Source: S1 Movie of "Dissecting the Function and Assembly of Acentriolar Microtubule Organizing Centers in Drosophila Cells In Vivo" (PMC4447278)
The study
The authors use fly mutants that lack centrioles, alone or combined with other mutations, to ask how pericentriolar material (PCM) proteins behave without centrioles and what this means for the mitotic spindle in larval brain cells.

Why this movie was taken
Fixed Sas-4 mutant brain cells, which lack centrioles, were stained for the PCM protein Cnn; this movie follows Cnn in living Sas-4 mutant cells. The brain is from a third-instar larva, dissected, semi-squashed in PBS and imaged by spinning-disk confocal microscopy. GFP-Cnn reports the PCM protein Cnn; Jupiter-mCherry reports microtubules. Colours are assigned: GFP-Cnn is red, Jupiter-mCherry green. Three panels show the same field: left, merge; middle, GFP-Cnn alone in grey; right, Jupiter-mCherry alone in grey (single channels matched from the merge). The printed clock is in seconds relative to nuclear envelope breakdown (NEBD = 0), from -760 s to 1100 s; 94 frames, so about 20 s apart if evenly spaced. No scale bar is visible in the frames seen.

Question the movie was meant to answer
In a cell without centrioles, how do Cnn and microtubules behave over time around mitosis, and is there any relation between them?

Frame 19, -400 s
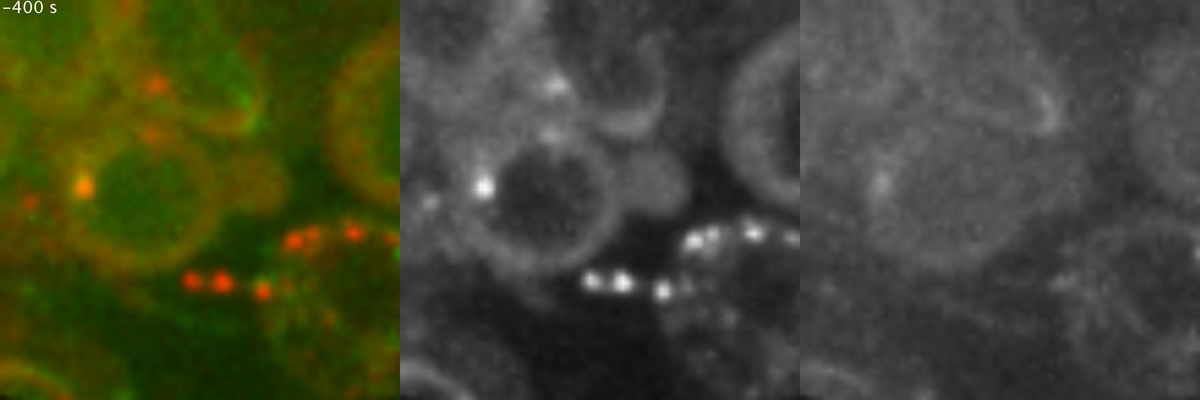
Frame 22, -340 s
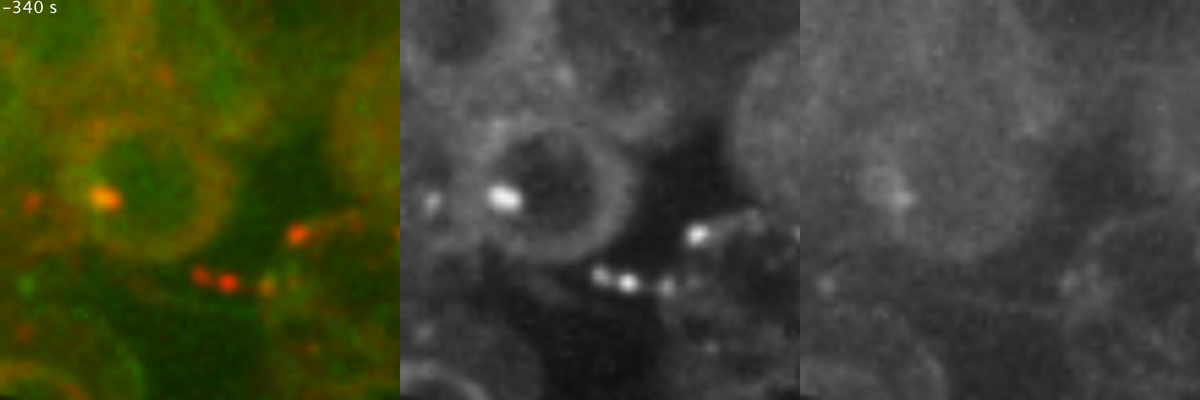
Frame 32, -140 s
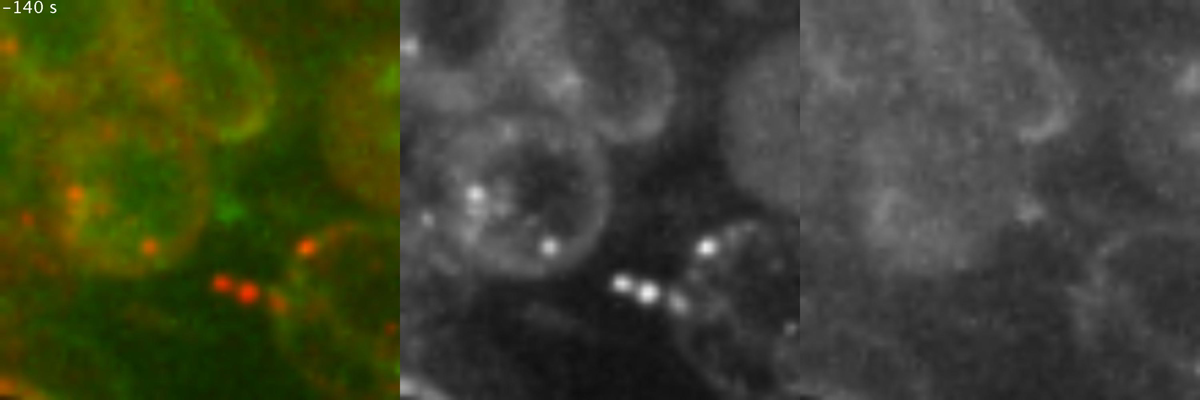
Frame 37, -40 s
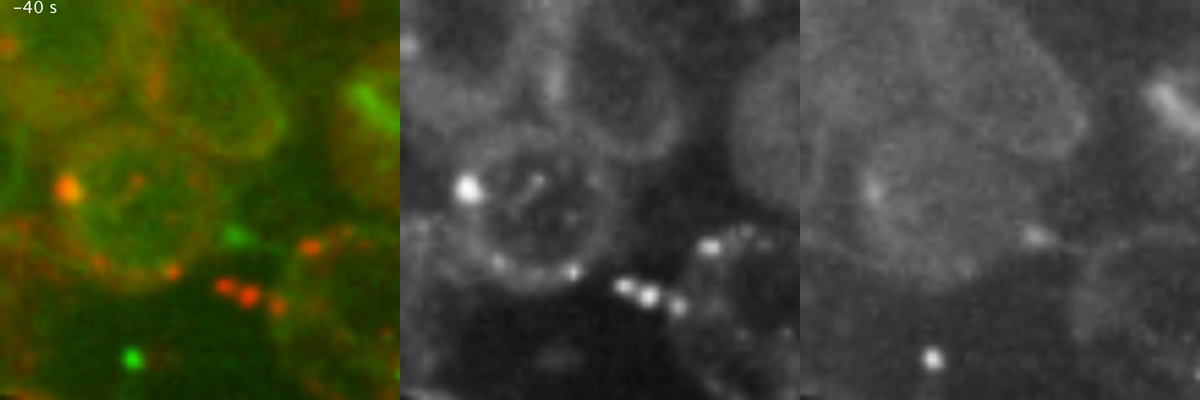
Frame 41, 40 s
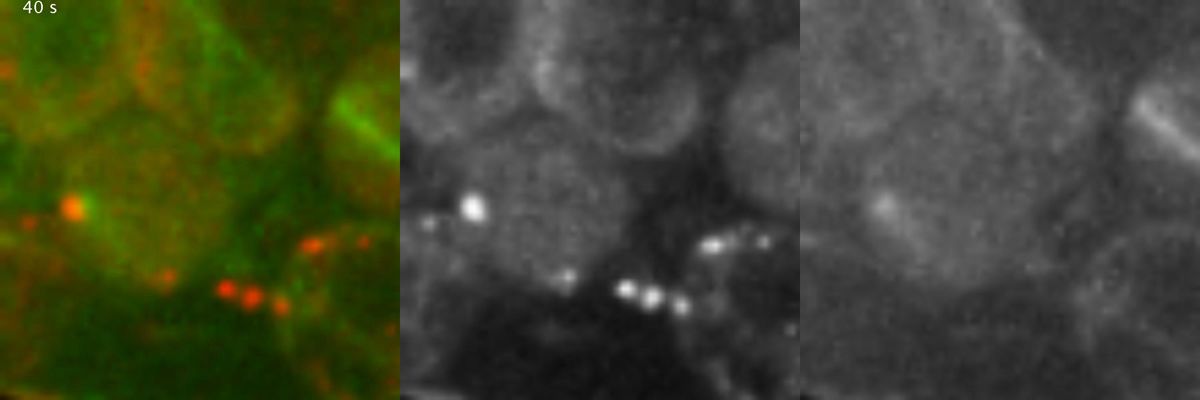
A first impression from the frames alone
The Cnn assembly unfolds into an arc and a chain, then draws back into one body before NEBD. Seen: a compact body (-300 s) becomes an arc (-240 s), a beaded chain (-180 s) and scattered foci (-140 s), then one bright body (-80 to -40 s). Jupiter broadens as Cnn spreads and is more compact again as it regathers. Inference: a scaffold lacking a centriole core may deform and fragment under microtubule and motor pulling, yet re-cohere, so the centriole may supply mechanical integrity as well as recruitment. In other work, PCM scaffolds are known to bear microtubule forces.

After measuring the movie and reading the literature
A centriole-free organising centre opens, leaving two bodies
In the one fly brain cell filmed this way, the compact Cnn body that organises microtubules without centrioles opened into a beaded arc over the nucleus before division and gave way, within about three minutes, to two bodies: a large one with microtubules and a smaller one with none visible.

This rests on one event in one cell. The tests that would settle it (volume imaging, marking half the body, removing microtubules or motors, a centriole-containing Cnn control) are not in the paper's movies.

Centrosomes normally separate along the nuclear surface before nuclear envelope breakdown. This Sas-4 cell lacks centrioles but has one Cnn body that organises microtubules. At -300 s it is compact, about 1.7 um. It bends by -240 s, is 4.0 um with four beads at -180 s and 4.6 um with six maxima at -160 s. Beads in the same field stay sharp, field shifts are small and no frames repeat, although the bead total dips at -320 and -300 s, so some focus or position change preceded the opening.

The return to one body needs correcting. The bright body at -100 s sits where the arc's left end already was. A second spot remains at the lower right with 26-38% of segmented Cnn. Linking joins it to the arc's right end at two of three thresholds; at the lowest it fails. Cnn is not conserved: the total dips at -140 s, then both bodies brighten, and other rim foci appear independently. Splitting is therefore mixed with growth or focus change.

Jupiter mostly weakens rather than spreads and recovers after Cnn. The left body has Jupiter signal; the right spot has none above the rim from -80 s.

I favour deformation and unequal break-up of one body, at 55%. A loose cluster spreading through focus, or disassembly with fresh assembly at two sites, are the main rivals. Deforming and fragmenting is supported in this cell. Pulling by microtubules or motors, and a centriole's role in integrity, are untested. Dynein is on Sas-4 aMTOCs at metaphase, but in the Dlic movie the prophase spot is compact or undetected; the asl movie lacks these bodies.

The authors report dots that form before breakdown, nucleate microtubules and later cluster at poles. Figure 2A uses this cell but jumps from -400 to -100 s, across the event; Figures 1, 3, 5 and 7 do not show it. The nearest known work, opened, is in mouse oocytes, where acentriolar MTOCs are stretched into ribbons on the nuclear envelope by dynein and fragment before breakdown. What is left as new is a single example in a fly mitotic cell, ending with a second Cnn spot lacking visible microtubules.

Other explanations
(1) A loose cluster of Cnn particles that always was an aggregate and spreads or passes through focus: about 20%. For: paper describes multiple dots that cluster; bead totals show a focus or position change at -320 to -300 s. Against: smooth curved shape at -260 to -220 s.
(2) Turnover: the first body disassembles while two others grow from cytoplasmic Cnn: about 15%. For: dip at -140 s, both ends then brighten, new rim foci appear. Against: linking to both ends of the arc. A mixture with the main account is likely.
(3) One intact body tilting through the plane: about 7%. Against: gapped 3.3-4.6 um arc and separated ends; would need a body much longer in z.
(4) Drift, repeated frames or compression: about 3%; checks speak against.
Cause and order with microtubules: unresolved. Jupiter peaks at -280 s as deformation begins, then falls; microtubule loss could be cause or consequence.

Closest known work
NEAREST: PMC4501430 (opened, passages). Mouse oocyte acentriolar MTOCs decondense by PLK1, are stretched by BicD2-anchored dynein into fragmented ribbons on the nuclear envelope before NEBD, fragment further by KIF11 and regroup at poles. Same: centriole-free, stretching and fragmenting before NEBD. Differs: meiotic, several MTOCs, 3D, perturbed, counted. Left as new: one mitotic fly cell, one Cnn body, most signal regathered before NEBD, and a second spot without visible microtubules.

PMC4542290 (opened, passages): without PLP, Cnn fragments and moves off on centrosomal microtubules in fly embryos with centrioles. PMC9307276 (opened, passages): centriole-free PCM in human interphase cells is compact, fragments in nocodazole and reassembles. PMC11804907 (opened, passages): Cnn scaffold gives mechanical strength. PMC4175739 (opened, passages): Asl, Spd-2 and Cnn scaffold assembly. PMC5829501 (abstract only): pulling forces help disassemble worm PCM.

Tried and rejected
Nuclear area as a focus test: the threshold jumped to a gap outside the cell; not used. Span at -360 s (5.6 um, a faint second patch) and from -140 s on (right spot merged or dropped at the region edge) not used. Jupiter inside the arc against on Cnn: 105 v 120 at -220 s, 112 v 108 at -180 s; no claim. Whole-cell Jupiter radius jumped with other signal; local measure used. Linking at threshold 25 failed. Fate of the right spot after -40 s: ambiguous. Later scatter and regathering (+400 to +820 s) is pole clustering the authors already describe. Searches for the same event in fly mitosis returned only the source paper as relevant.

